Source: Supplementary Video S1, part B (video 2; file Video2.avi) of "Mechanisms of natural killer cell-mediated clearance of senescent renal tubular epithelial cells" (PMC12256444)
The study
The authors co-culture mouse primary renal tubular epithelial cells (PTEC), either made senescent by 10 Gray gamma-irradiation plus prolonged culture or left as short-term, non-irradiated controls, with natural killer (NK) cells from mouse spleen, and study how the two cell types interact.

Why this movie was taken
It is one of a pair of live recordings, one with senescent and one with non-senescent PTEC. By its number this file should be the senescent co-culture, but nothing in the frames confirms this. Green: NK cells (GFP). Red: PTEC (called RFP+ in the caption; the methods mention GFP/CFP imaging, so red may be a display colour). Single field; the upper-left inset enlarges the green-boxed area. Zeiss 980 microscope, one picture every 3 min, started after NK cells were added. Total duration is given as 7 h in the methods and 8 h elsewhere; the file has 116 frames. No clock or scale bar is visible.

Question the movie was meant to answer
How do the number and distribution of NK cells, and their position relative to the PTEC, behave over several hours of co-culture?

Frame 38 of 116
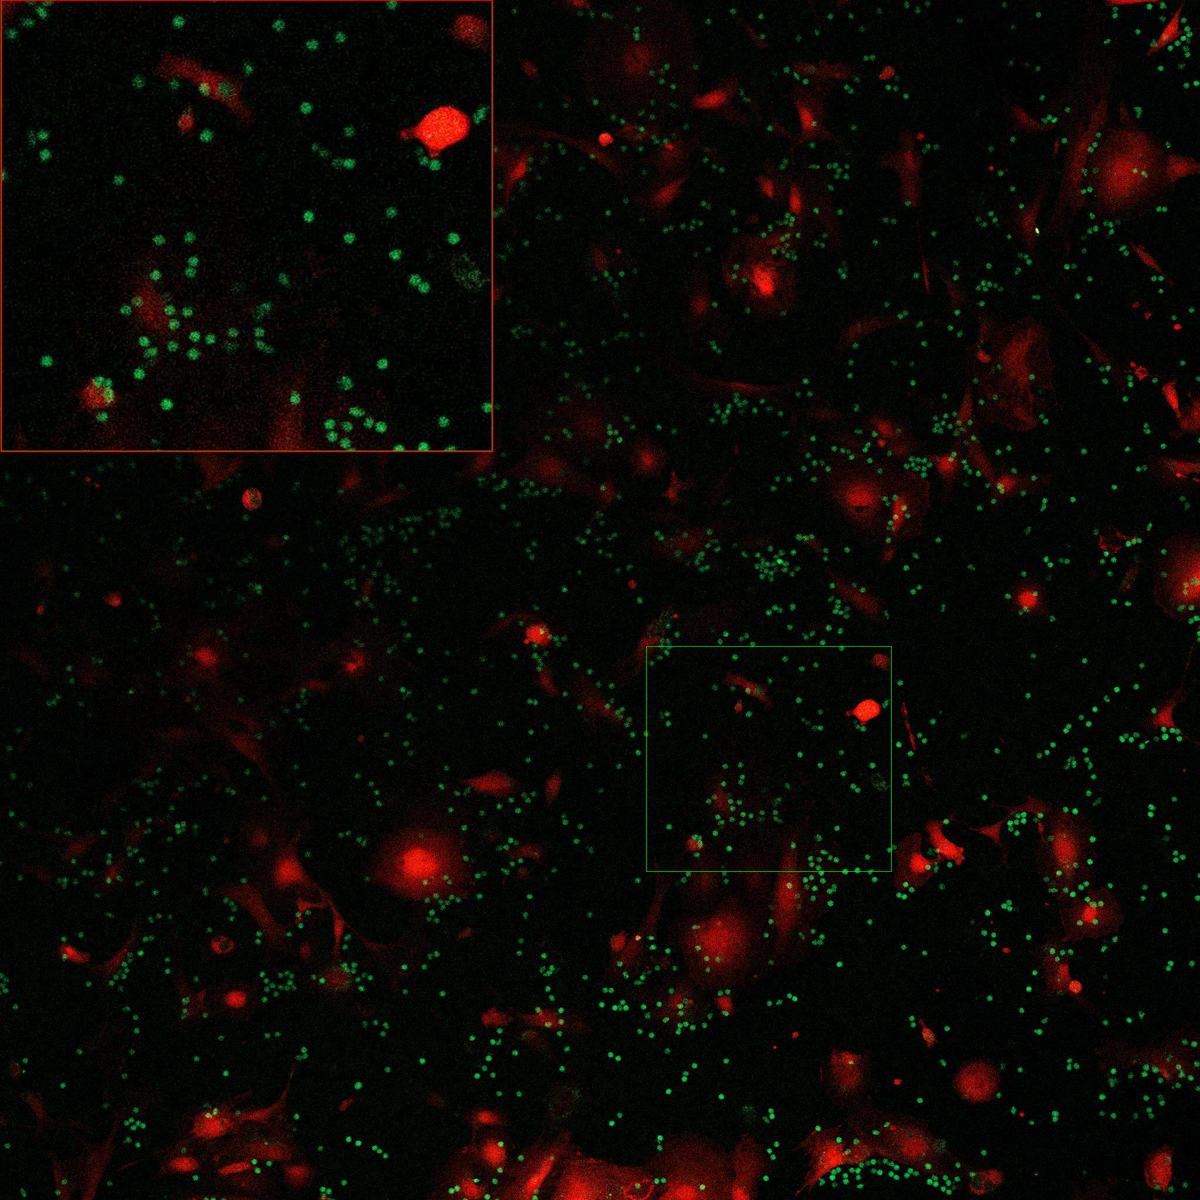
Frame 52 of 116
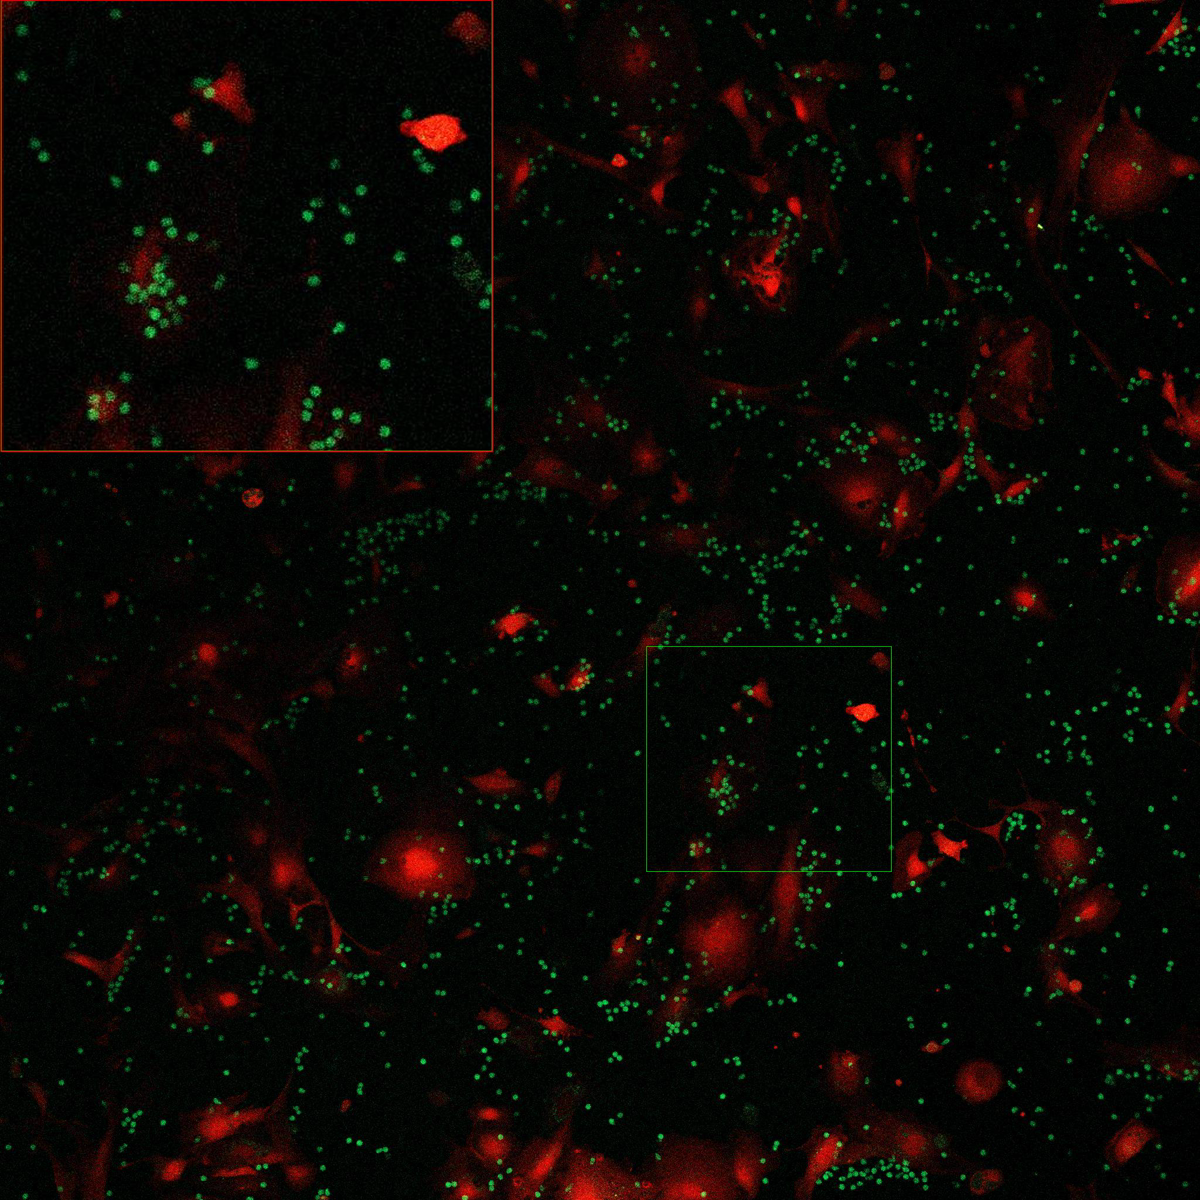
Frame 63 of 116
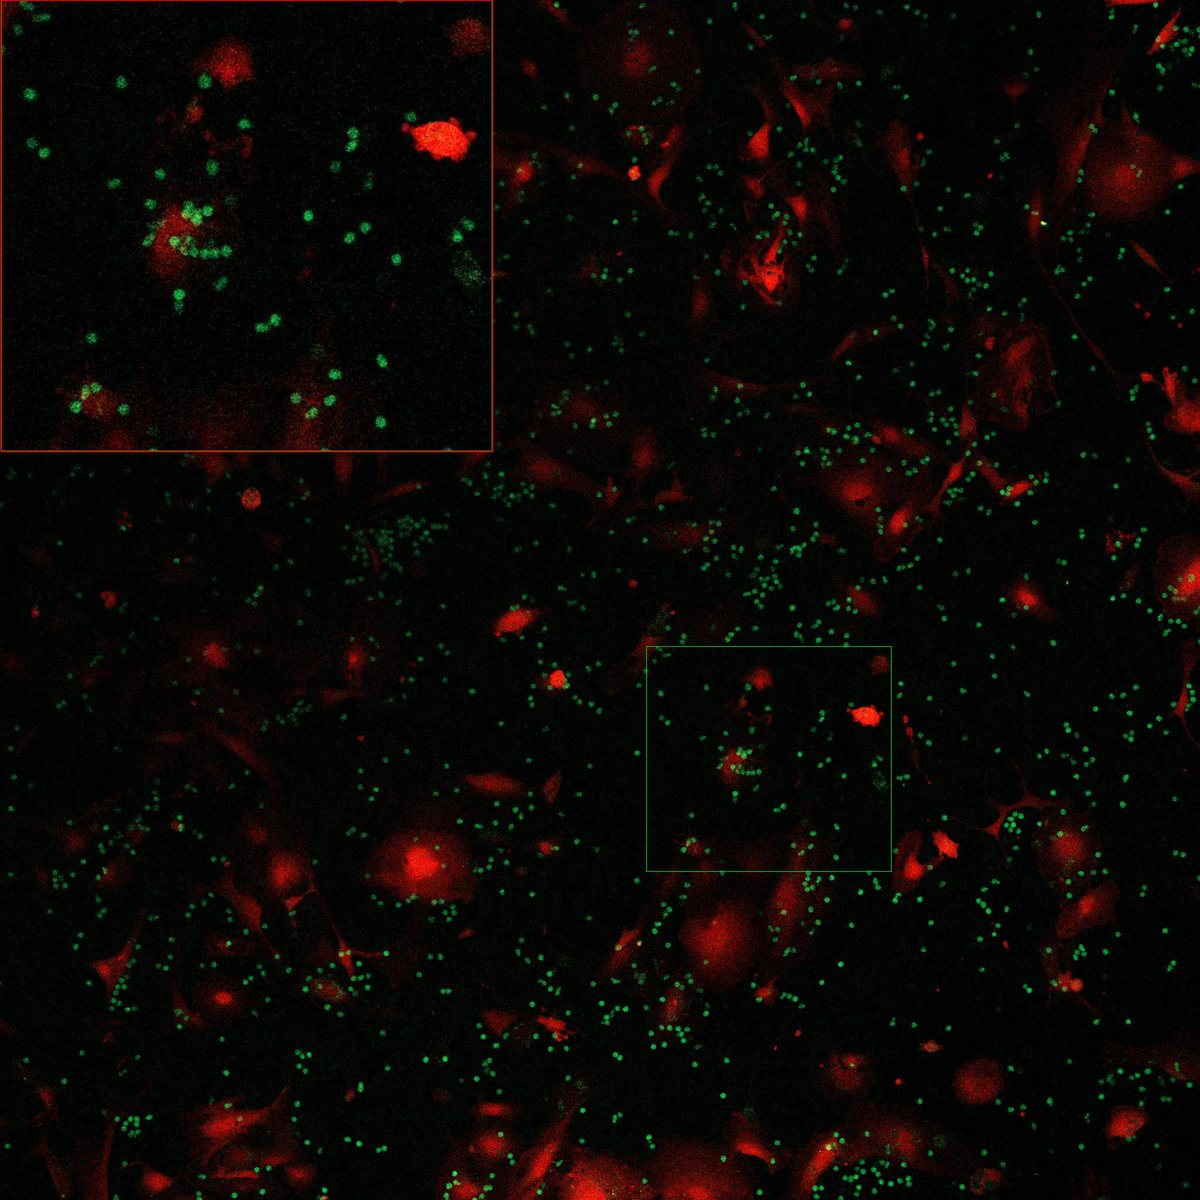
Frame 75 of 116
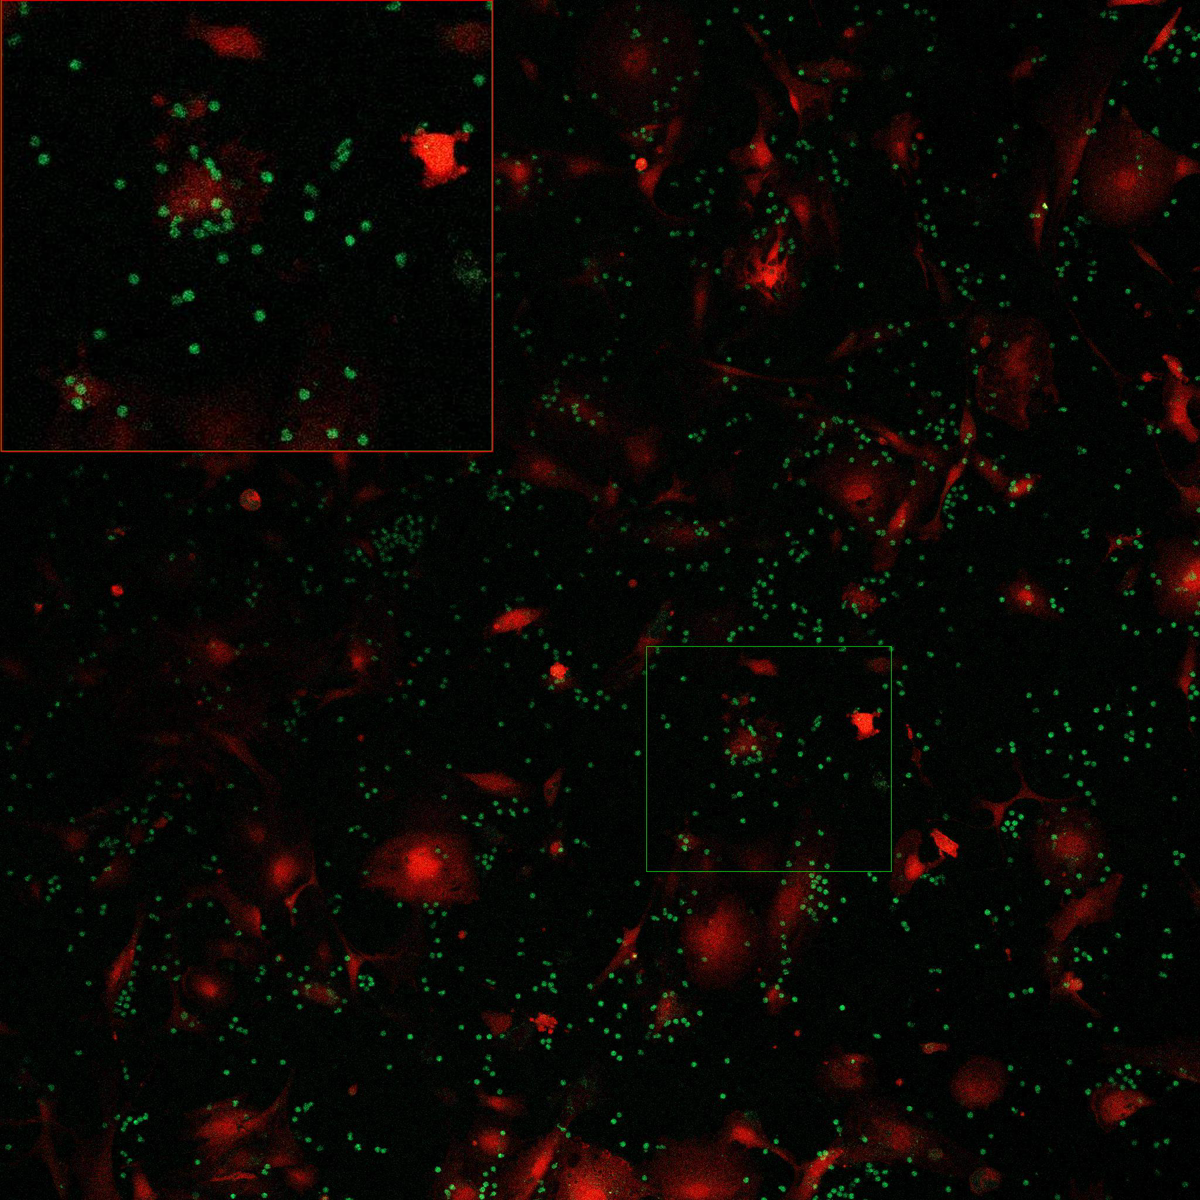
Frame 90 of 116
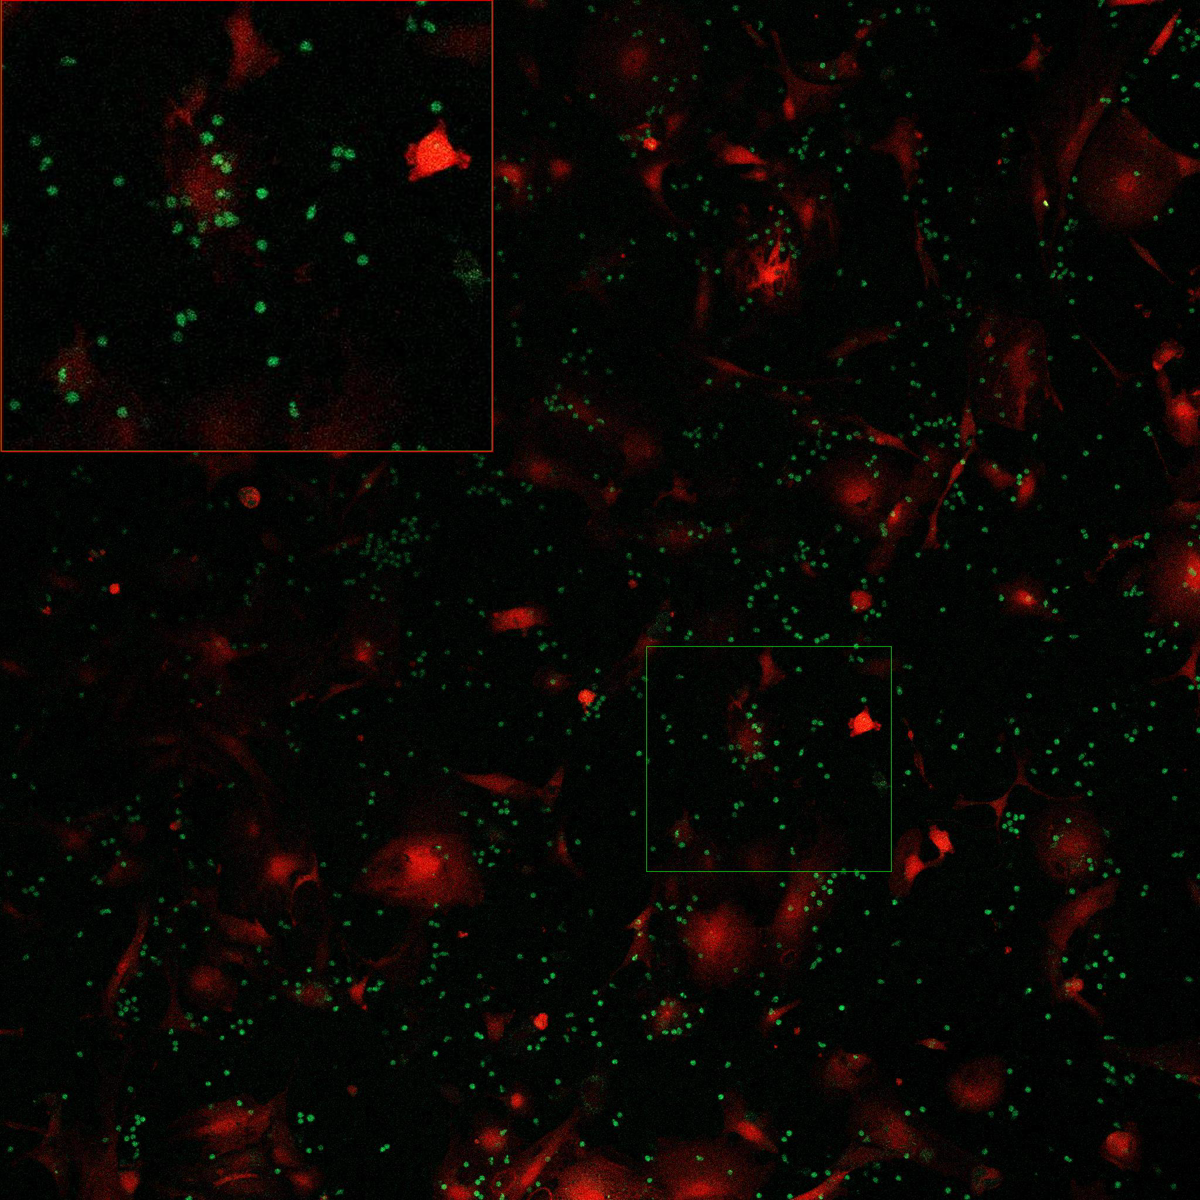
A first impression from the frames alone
NK groups on apparently bare substrate may outline PTEC that the RFP channel does not show. Seen: dozens of NK cells gather in an arched band by about frames 27-38. They stay at similar spacings rather than piling up, draw into a more compact patch by about frames 56-90, then thin out. Almost no RFP lies beneath them except a thin strand. Inference: a sharply bounded group that shrinks as a whole looks like cells riding on a contracting surface, for example a very flat or RFP-negative PTEC. If so, counts over 'PTEC' versus 'bare' substrate are wrong, and the hidden cells may be the most attractive ones. NK-NK adhesion or swirling medium could also gather them.

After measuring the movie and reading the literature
Killer cells gather where no target shows
In one spot of one movie, natural killer cells rose from about 19 to 34 over roughly an hour and a half where the red marker shows little kidney cell; they moved individually rather than riding together on a shrinking surface, and the recording cannot tell whether an unmarked cell lay beneath them.

What cannot be tested comes first: there is no transmitted light, membrane stain or cell-free well for this field, so whether a cell lies under the group stays open.

The first reader saw natural killer (NK) cells gather on apparently empty ground and suggested they rode on a hidden, contracting kidney cell. The gathering is real: 19 to 34 NK per frame while the field falls from 1666 to 859, the largest rise of 273 overlapping boxes. Local brightness matches, so it is not focus. This is one group in one movie.

'Bare' is half right. NK light leaks into the displayed red, so I masked NK and compared red at matched distances. The strand-free part is close to bare ground (2.56 vs 2.44-2.48), while a dim lamella is detected (3.40). Yet by frames 43-80 about half of the NK lie within 10 px of visible RFP, slightly more than area share, as a strand and a lamella move in. While the arc formed they were no closer than area share. Other named groups are at or on RFP cells.

'Shrinks as a whole' fails: the cluster first grows, the left edge stays put and mainly the right edge draws in. Neighbouring NK do not move together (0.02), as is ordinary here (14 of 37 boxes equal or lower), whereas NK at one visibly contracting PTEC do (0.21).

Could a static hidden cell be there? RFP-poor cells exist in these cultures: one measured in Video1 and one green-dominant body in this movie. But neither channel shows a cell beneath the group. I first took slow NK motion as support; a field-wide check removed it, since NK on bare ground move as little (median 19 px2, n=146, vs 22, n=24, in the group away from RFP). A hidden adhesive patch is a weak first choice (35%), hardly ahead of NK contact near thin visible PTEC (30%) and medium flow (20%).

The paper reports NK clustering around senescent PTEC. Fig 1G shows no red layer, and I found nothing on clusters off labelled cells. NK-NK clustering and the blind spot for unlabelled cells are known.

What remains is a caution: red-negative is not proof of cell-free ground in these cultures, so 'on PTEC' counts need transmitted light or a membrane stain.

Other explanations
1) NK gather near thin VISIBLE PTEC and stay by NK-NK contact; about 30%. For: 75-78% within 20 px of RFP in fr 43-80, and RFP structures converge on the group; NK-NK clusters are known (PMC5225448). Against: closeness is little above area share, the arc formed before the strand moved in, and spacing does not tighten.
2) Medium flow or settling; about 20%. For: arc shape, depletion beside it, chain-like smears at fr 20-32. Against: drift-corrected tile means show no clear stream to the group and the group lasts over 3 h. No cell-free well to test it.
3) NK carried by a contracting hidden cell, as first written; about 5%. For: narrowing in x of 0.004-0.011 per frame vs about 0 in one control area; confinement alone would give roughly 0.002-0.003 (my estimate). Against: neighbour velocity correlation in the group is 0.02 (95% -0.01 to 0.05), ordinary for the field (14 of 37 boxes equal or lower, median 0.05), whereas NK at 1 visibly contracting PTEC give 0.21 (0.13-0.29). A slow contraction hidden under active crawling is not excluded.
4) Focus, bleaching or detection artefact; about 2%. Against: local brightness match.
5) Other, including chemokine or matrix cues; about 8%, untested.

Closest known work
Nearest: PMC12256444 (opened, source). Same: NK clustering with senescent PTEC. Left as new: only that 1 persistent group sits partly off the red label and its members do not move as one surface.
PMC5225448 (opened by keyword): NK-NK clusters in microwells with IL-2, prolonged contacts, LFA-1 involved; no target monolayer.
PMC3945532 (opened by keyword): resting NK spend 89% of an 8 h assay in low-motility periods; fits the slow NK seen everywhere here.
PMC8341626 (opened by keyword): unlabelled cells are invisible in standard fluorescence imaging, solved with a tracer in the fluid; same caveat, different method.
PMC4789586 and PMC12883145 (openings only): NK removal of senescent cells.

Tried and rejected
- Red haze under the group: reduced to bare-area level in the strand-free part once bleed and distance from NK were matched.
- Core clusters 92-100% 'near red': inflated by bleed; the corrected map gives 49-54% of group NK.
- Restricted motion as a sign of a cell beneath: based on 9 and 6 bare tracks; withdrawn after a check.
- Velocity correlation 0.02-0.07 vs 0.28: repeated with box lines removed and a different window as 0.02 vs 0.21. Other areas in a check were also low (0.04-0.13), so low coherence is the field norm.
- Cluster hull is threshold-dependent, so total spread and edges were added.
- Late Video1 counts include speckles in PTEC and are not used as NK counts.
- Searches found no paper using NK position to reveal unlabelled targets; titles and abstracts only.

